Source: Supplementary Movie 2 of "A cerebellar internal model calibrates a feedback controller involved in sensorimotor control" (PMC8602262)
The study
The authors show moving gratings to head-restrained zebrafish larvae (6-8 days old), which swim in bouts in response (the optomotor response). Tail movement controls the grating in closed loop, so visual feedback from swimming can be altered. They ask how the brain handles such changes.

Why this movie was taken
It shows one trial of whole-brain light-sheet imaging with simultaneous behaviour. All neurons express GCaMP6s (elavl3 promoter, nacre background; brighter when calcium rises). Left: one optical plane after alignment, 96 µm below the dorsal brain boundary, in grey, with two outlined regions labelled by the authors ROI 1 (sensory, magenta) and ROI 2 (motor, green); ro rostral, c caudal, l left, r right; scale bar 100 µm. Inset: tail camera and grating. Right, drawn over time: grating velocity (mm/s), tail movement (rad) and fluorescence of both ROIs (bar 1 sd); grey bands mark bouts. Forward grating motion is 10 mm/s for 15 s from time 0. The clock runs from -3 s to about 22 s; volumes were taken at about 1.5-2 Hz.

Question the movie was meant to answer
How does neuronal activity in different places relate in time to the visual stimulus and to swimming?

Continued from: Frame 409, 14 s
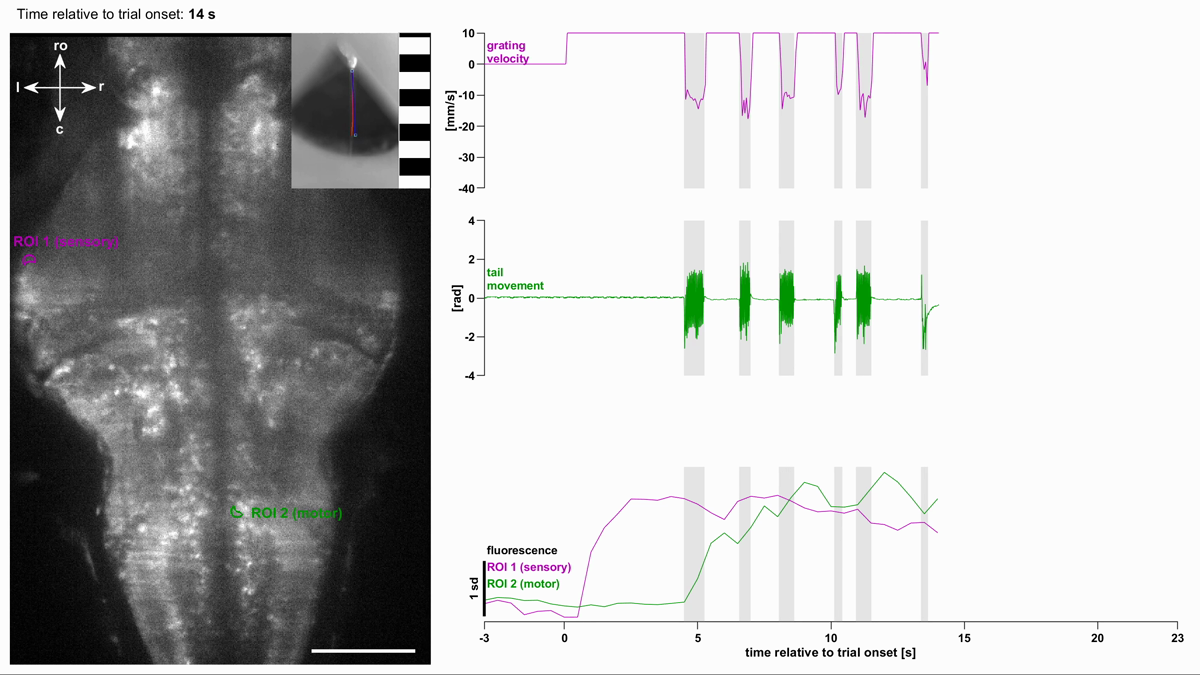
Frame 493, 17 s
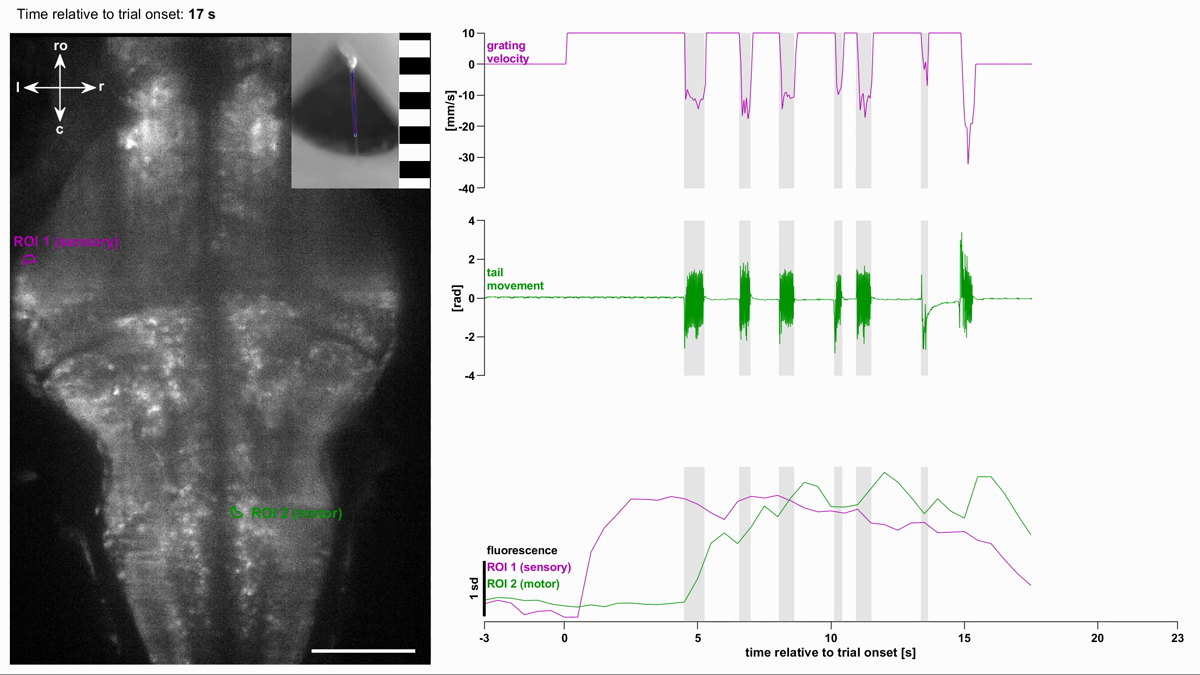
Forward flow has ended, and both populations are releasing their activity. Before that, the sensory ROI held steady from 14 to 15 s under continuous flow, so any adaptation had levelled off. The fish launches its last bout at about 14.8 s and swims for about 0.5 s, across the stimulus's end. After a small opposite deflection, an early bend reaches about +3.4 rad, opposite in sign to the previous movement's largest, and rapid beating follows. The grating drops to about -20 and then -32 mm/s, probably partly because the +10 mm/s drive disappears mid-bout, then stops.

Calcium in the motor ROI had fallen about 0.35 sd before this bout, gains about 0.75 sd by 15.5 s, then loses 1 sd by 17.5 s as the tail stays straight. The flanking caudal columns brighten again on both sides, slightly more on the right, while the lateral neuropil that responded to the previous bends adds little and is already fading. Despite its large early bend, this movement therefore looks like the regular bouts in the hindbrain, and any link between side and bend direction is weak.

The sensory ROI loses about 1 sd from 15 to 17.5 s without rebounding. Its continued fall long after swimming stops strongly supports flow as its main drive, with GCaMP6s decay slowing the decline.

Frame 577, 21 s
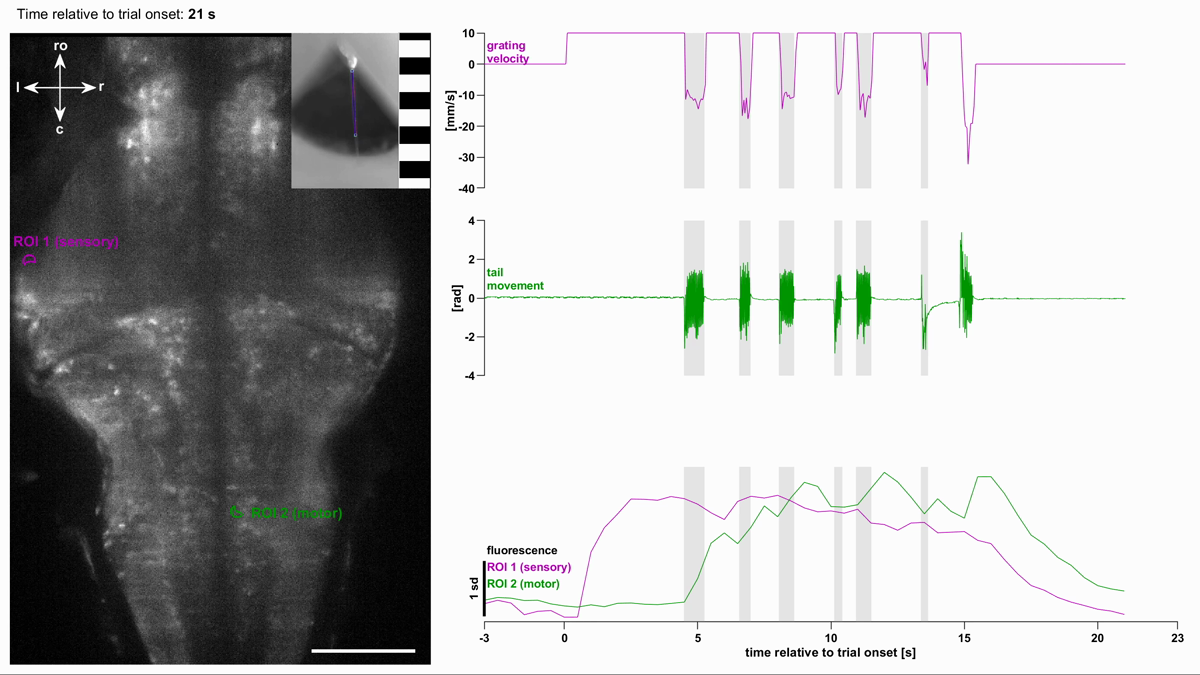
Both populations return almost to rest once the fish has neither flow to stabilise against nor a swim command. The grating stays still and the tail straight, with no bout for more than 5 s, whereas pauses after the first bout never exceeded about 1.9 s. Repeated swimming therefore probably needs continuing flow, whatever drive is carried between bouts.

Calcium in the motor ROI loses about another 1 sd, ending roughly 0.2 sd above its pre-swim level, and the sensory ROI loses about 0.5 sd, reaching its level at motion onset. Both falls slow progressively, roughly halving every 1.5 s. So similar a time course in different circuits points to GCaMP6s clearing after firing stops, rather than sustained activity, though weak residual firing cannot be excluded.

The flanking caudal columns dim on both sides, supporting their shared recruitment with swimming. The rostral clusters and the cells beside the midline in the anterior hindbrain dim too, so much of their signal also belonged to the trial. A few cells at the left lateral edge of the anterior hindbrain hardly change; their brightness probably reflects high expression or activity unrelated to the task.

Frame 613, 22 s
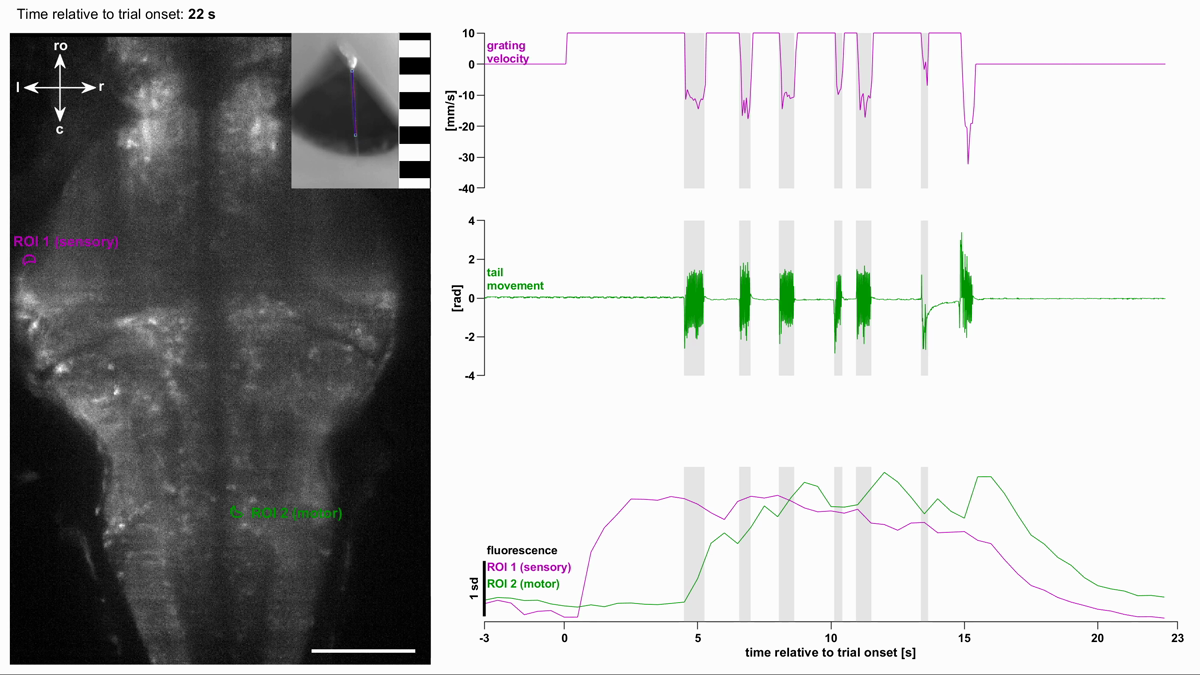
The larva's visuomotor circuits have now settled back to rest, and little else changes. With the grating still and the tail straight for about 7 s since the last bout, the motor ROI loses only another 0.1 sd and flattens about 0.1 sd above its pre-swim level. The sensory ROI creeps down less than 0.1 sd, to its level at motion onset. Calcium clearance is therefore nearly complete, and neither population appears to hold a lasting trace of the trial. The brain as a whole is about as bright as when the movie began, when it was probably still clearing calcium from earlier activity.

Over the trial, the sensory population rose with forward flow before any swimming and fell after flow ended, while the motor population rose only with tail movement. Cells beside the midline at the midbrain–hindbrain border and in the anterior hindbrain behaved as an intermediate stage should: they climbed slowly during flow, before the first bout, and rose further with swimming. Whether they time bouts is not shown. Because swimming always changed the flow, this single trial cannot separate motor command from feedback in the motor ROI, or lost visual drive from swim-related inhibition in the sensory ROI.

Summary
The larva stabilises itself against visual flow. In other work, retinal and pretectal motion neurons drive premotor hindbrain cells that trigger spinal swim circuits; here the tail's closed loop then reverses the flow. During the baseline (-3 to 0 s) the whole plane dimmed slightly, probably calcium clearing from earlier activity. The sensory ROI then rose about 2 sd, reaching a plateau by 2.5 s under 10 mm/s flow, while the tail stayed straight and the motor ROI flat. Cells beside the midline at the midbrain–hindbrain border and in the anterior hindbrain climbed more slowly on both sides, still rising when the first bout came at about 4.5 s. Seven movements followed flow in all, the last at about 14.8 s. Motor ROI calcium climbed around most bouts, stacking to about 2.4 sd above its pre-swim level by 12 s, and sagged in pauses; columns flanking the caudal hindbrain midline brightened and dimmed with it on both sides, and much of the plane brightened too. The sensory ROI dipped around several bouts and drifted about 0.6 sd below its plateau by 15 s. When flow and swimming stopped, both signals decayed, at a rate consistent with slow GCaMP6s clearing, and were near baseline by 22 s.

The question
The movie answers this partly. It separates three time courses: sensory ROI calcium follows forward flow, rising 3.5 s or more before any swimming (3–4 s frames) and falling after flow ends (17–21 s); the medial anterior hindbrain cells, which have no plotted trace, climb through the flow before the first bout (about 8–11% by 2.5 s, 19% by 4.5 s) and rise further with swimming; motor ROI calcium ignores flow alone and rises with bouts (5–9 s), falls before several of them, and decays when swimming stops. The flanking columns suggest a wider swim-related population. Command cannot be separated from tail feedback or reversed flow, since swimming always changed the flow. Volumes every 0.5 s and slow GCaMP6s hide which motor cells lead the tail. This is one trial, one plane and two chosen ROIs.

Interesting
First, the initial bout took 4.5 s, but later pauses lasted only about 0.5–1.9 s, without a stronger sensory signal. Drive may persist between bouts, perhaps in the medial anterior hindbrain cells that ramp before the first bout and lose little in the first pause. The bout threshold may instead fall, or bouts may be timed at random (PMC4436576 favours a memoryless process). The ramp and the shortening are clear here, their link is not. Testing whether ramp height predicts bout time across many trials, including pauses, would tell.

Second, the large lopsided bends at 13.4 s coincided with strong brightening of lateral caudal hindbrain neuropil on both sides (about 40–50% of resting level) but little of the flanking columns, the reverse of regular bouts. This may be turn or struggle recruitment. The difference is clear, but it is one event. The last bout, despite its large early bend, did not repeat it, and side biases were small. Many such movements and a calcium-insensitive marker would help.

Third, the sensory ROI declined over the trial and dipped after several bouts, sometimes recovering late, while the rest of the plane brightened. Adaptation, lost flow or swim-related inhibition could explain it. The decline is clear, its mechanism not. Open-loop trials and replaying recorded flow to a resting fish would separate them.

